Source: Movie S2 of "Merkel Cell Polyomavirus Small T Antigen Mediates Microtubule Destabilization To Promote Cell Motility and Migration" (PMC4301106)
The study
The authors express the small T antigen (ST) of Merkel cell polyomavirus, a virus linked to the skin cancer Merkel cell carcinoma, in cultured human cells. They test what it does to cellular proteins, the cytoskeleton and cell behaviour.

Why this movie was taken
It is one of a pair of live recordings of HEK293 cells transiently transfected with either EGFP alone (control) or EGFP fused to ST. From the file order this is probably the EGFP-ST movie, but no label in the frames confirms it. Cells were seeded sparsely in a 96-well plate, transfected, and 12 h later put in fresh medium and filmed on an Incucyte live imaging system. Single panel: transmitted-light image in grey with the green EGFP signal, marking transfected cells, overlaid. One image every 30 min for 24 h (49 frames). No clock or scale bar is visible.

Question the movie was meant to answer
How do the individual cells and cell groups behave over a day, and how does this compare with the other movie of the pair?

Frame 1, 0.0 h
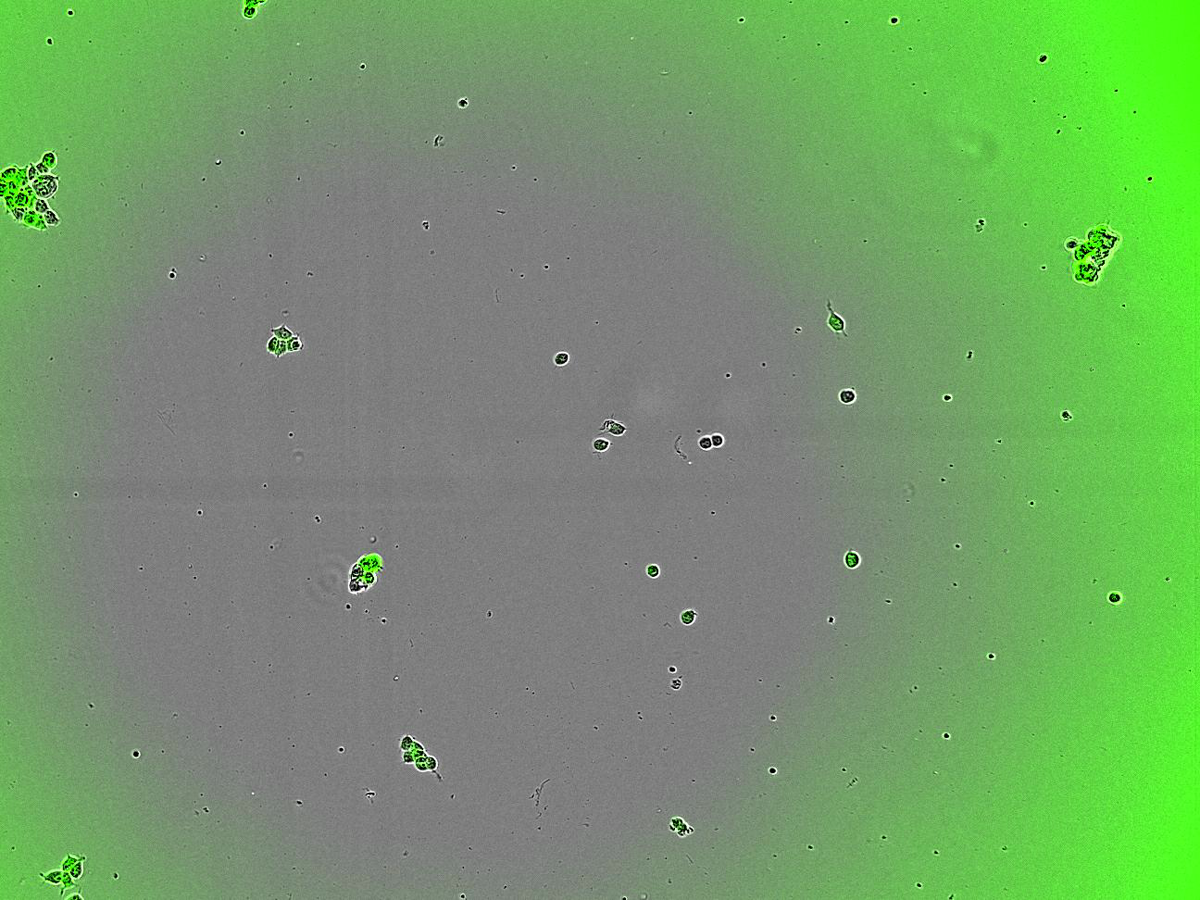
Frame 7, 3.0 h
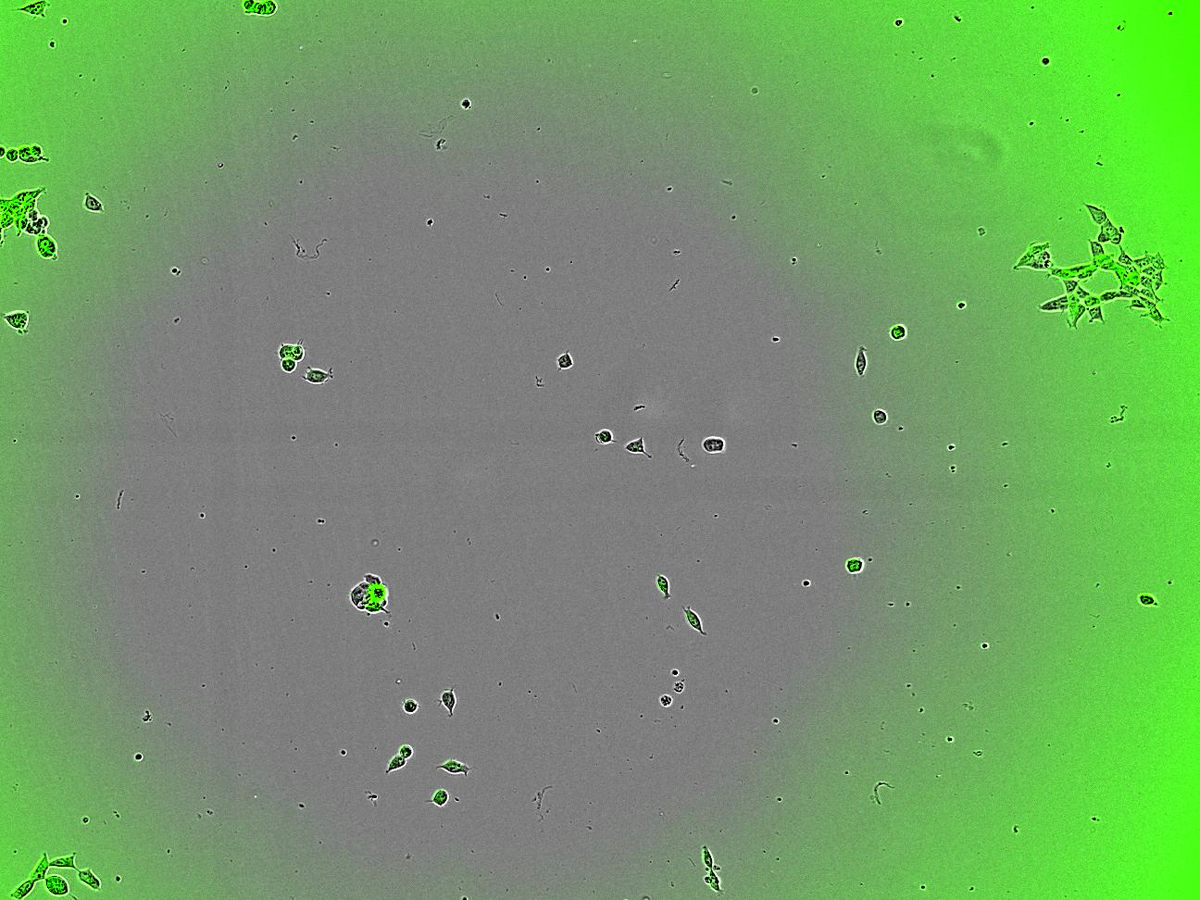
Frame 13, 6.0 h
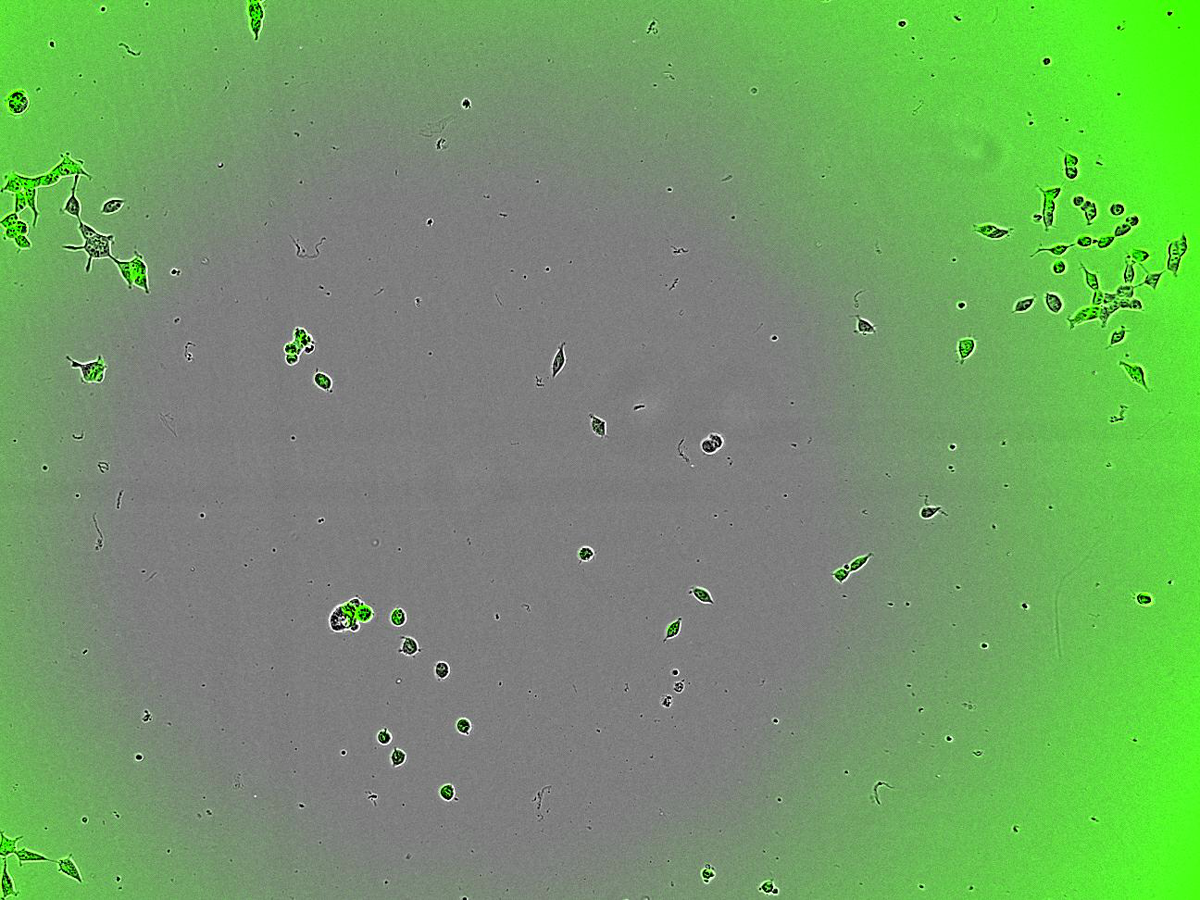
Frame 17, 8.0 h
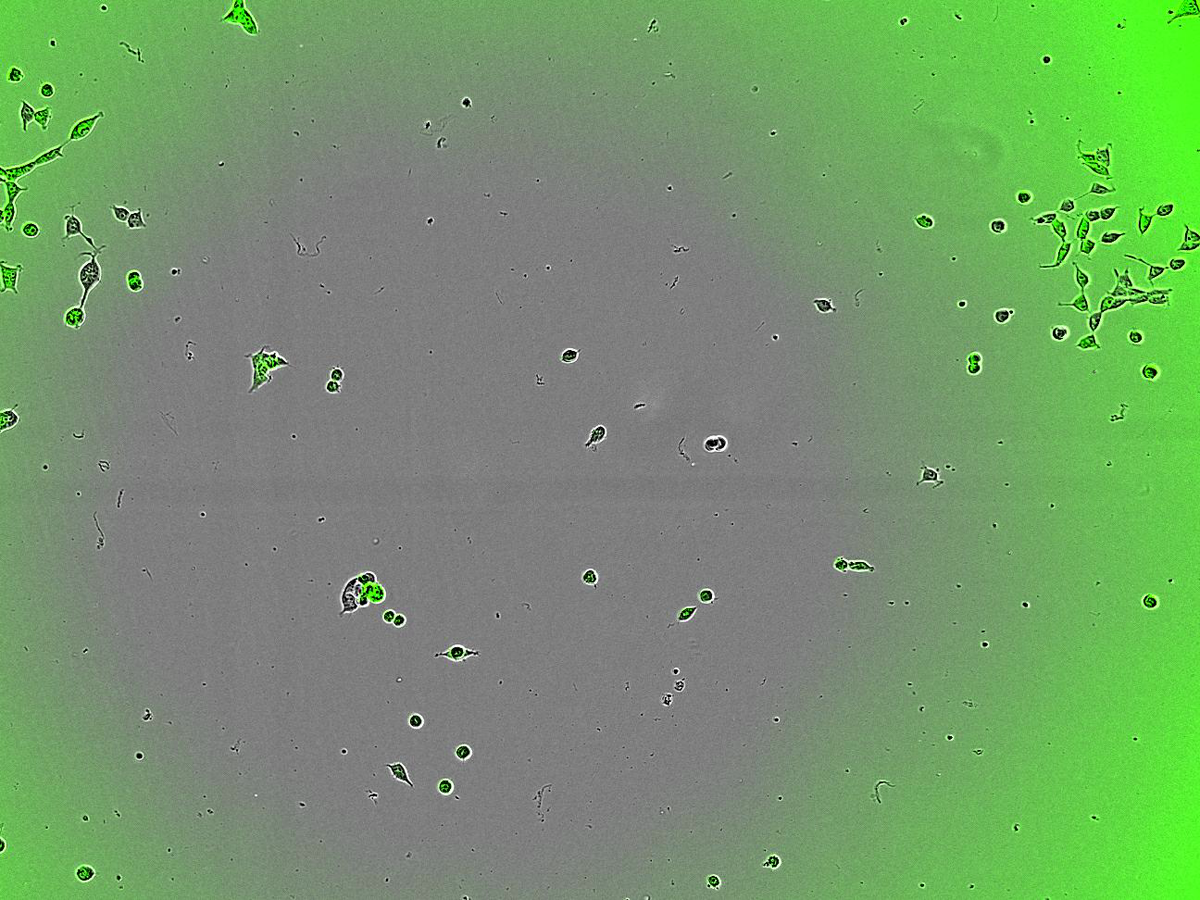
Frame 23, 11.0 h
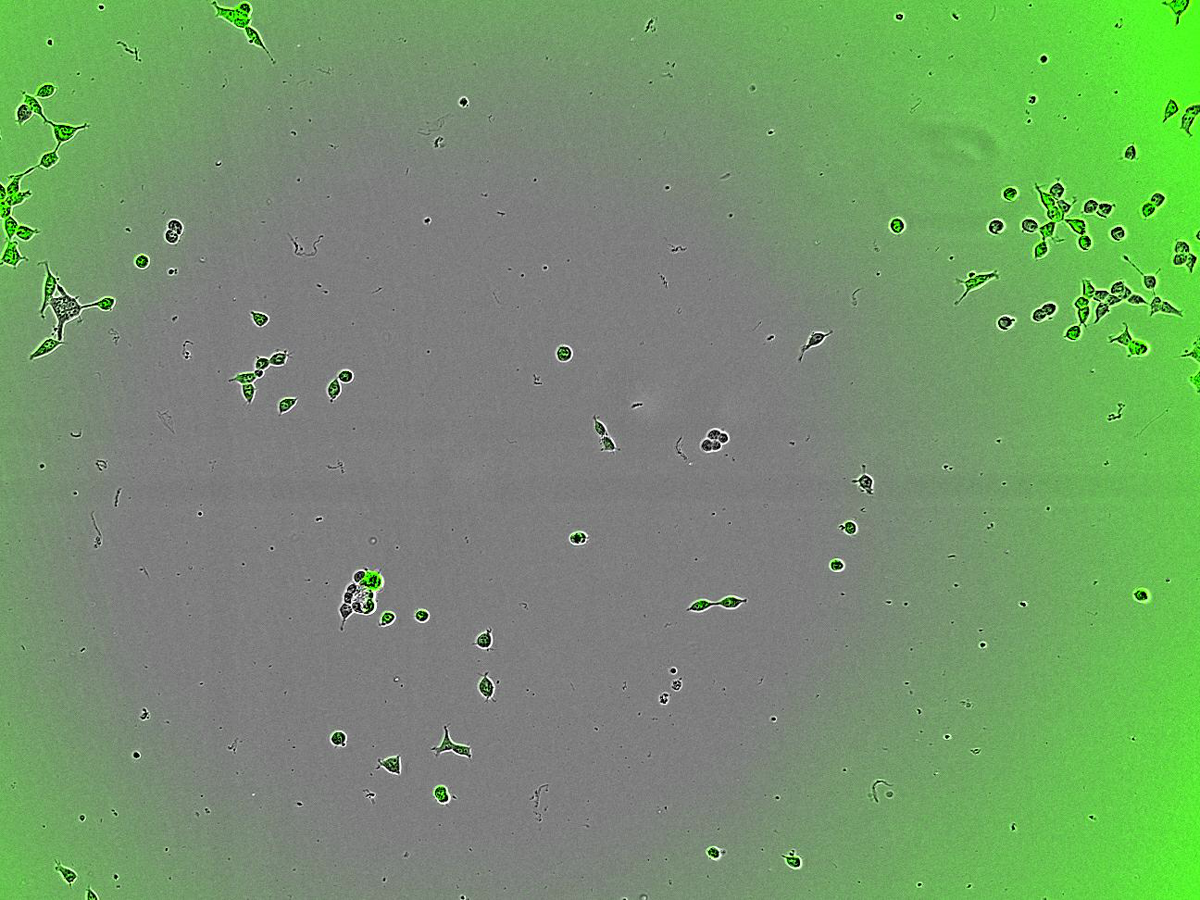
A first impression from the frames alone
The largest island opens from inside: an interior gap widens into a ring of cell chains before it fragments. Seen: the compact island spreads radially with points all round its rim (0.5-1 h). An interior gap is visible by 2-2.5 h and enlarges into a ring of stretched cells by 4.5-5 h. The ring then breaks, and several freed cells are round at 6 h. Pure rim-cell emigration would leave a shrinking compact core instead. Inference: outward rim traction puts interior junctions under tension, so the weakest central contacts fail first, like dewetting of a stretched sheet. The notes describe the ring but do not separate this tension-driven route from shedding at the edge.

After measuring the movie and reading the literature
One cell island opens mid-way before dispersing
In the recording of cells given the viral small T protein, one large clump flattens, opens a gap in its middle about an hour before any piece of it breaks away, and becomes a loose net of cell chains; other clumps in the same movie vary, and no control clump opens a comparable gap in the first six hours.

Untested first: nothing here measures force, junctions or depth, there is one well per condition, and the pattern does not hold for every ST cluster.

The source paper says that small T (ST) cells rapidly leave their colonies and points to the upper right of the movie. I examined how that island comes apart.

The opening is real. At 0 h the island is a thick clump. Over 1.5 h it flattens and sends points out all round. A crescent of bare substrate appears at 2 h, and by 2.5 h the patch matches background where cells had lain before. Coverage of its deepest quarter falls from 1.00 to 0.61 at 2.5 h and 0.12 at 5 h. The first separate piece appears at 3.5 h. This island does not shed its rim around a shrinking core.

The gap does not widen steadily. It shrinks from 326 to 236 px by 3.5 h, is bridged into three at 4 h, then reopens at 792 px with others beside it. It looks like a net being remade.

How general is it? Of six sizeable ST clusters, three show a gap of at least 90 px by 6 h, and only this one clearly opens before shedding. The upper-left island is already shedding when its gap is measured. The cluster with the brightest green signal stays compact at every time viewed to 24 h. In the control, none of six clusters opens such a gap by 6 h, though one never attaches. Three against none is not significant. A later control island expands nearly fourfold with a full core, so spreading alone does not open a core; small late control gaps do occur.

The cause is inferred. A pile of weakly joined cells that flatten and crawl outward would leave the middle empty, and later work from the same laboratory shows that ST lowers junction proteins and scatters clusters. Tension rupture remains possible: chains are stretched and edges concave. The gap's early shrinkage does not favour simple dewetting, and HGF-treated islands expand with lower tension. A cleft at 0 h lies near the later gap but was covered at 0.5-1.5 h. Loss of one central cell, or a difference between wells, is not excluded.

Holes opened by contraction in cell sheets are known. What is left as new is a description of one island. A decisive test would image many size-matched islands every 1-2 min with junction and stress readouts, with and without mild myosin inhibition.

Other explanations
(1) Tension rupture of a stretched sheet (first reader), about 25%. For: stretched chains, concave edges, points round the rim, gap before shedding in this island. Against: the gap shrinks for about 1.5 h after opening; 30-min frames cannot show recoil; in HGF-treated MDCK islands intercellular tension stayed lower than in controls (PMC5379206). The needed tests (stress mapping, myosin inhibition) cannot be run here.
(2) Reopening of a seam, about 12%. For: a bright cleft at 0 h lies about 5 px from the later gap. Against: cells covered the spot at 0.5-1.5 h; both lie near the centre, where coincidence is easy.
(3) Death or climbing-out of a central cell, about 8%. Against: no rounded or fragmenting cell seen in the gap at frames 5-7. Cells were not counted or tracked, and there is no z-stack.
(4) Well, medium or attachment difference instead of ST, cutting across 1-3. One well each, a very different green background, and slower spreading in the control. Not excluded. Which island cells carry ST could not be sorted.

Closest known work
Nearest for the event: PMC10008632 (opened by keyword): contractile forces open a hole in a smooth-muscle sheet, treated as fracture then dewetting. Differs: confluent sheet that retracts into 3D clusters.
Nearest for the protein: PMC6143273 (opened by keyword): ST in HEK293 lowers alpha-E-catenin and ZO-1 and scatters clusters in a fixed-cell assay, ADAM10-dependent. Differs: no live account of how a cluster opens in the passages read.
PMC4301106 (source, opened by keyword): same island, dispersal stated only.
PMC5379206 (opened by keyword): HGF-treated MDCK islands move outward with lower tension; 700 um islands, no gap found in the passages read.
PMC13469578 (abstract and start of introduction read): modelled holes in monolayers, none at high friction.
PMC5752956 (opened by keyword): ST filopodia and motility; no colony-opening passage found.
PMC2171213 (de Rooij 2005): not in the open collection. Douezan and Brochard-Wyart 2012: known only as a citation.
LEFT AS NEW: a description, in one island, that the core opens before any piece separates.

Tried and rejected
Rejected: drift, green saturation or debris as the cause of the gap; steady widening; a general rule that ST clusters open (3 of 6, with one compact at every time viewed to 24 h); gap-first as a general order (1 of 6). My earlier '2 of 2 large islands' is narrowed, because the second is cut by the frame and already shedding.
Control gaps: none printed before frame 32, then mostly 30-156 px with one of 447 px at frame 41 beside a large flat cell, so late control gaps do occur. A check was cut after frame 37 and completed by a check.
Green cells flank the gap at frames 5-6, but the uneven overlay does not allow sorting.
Not attempted: velocity fields, because displacements between 30-min frames approach a cell width; cell counts to rule out a lost cell.

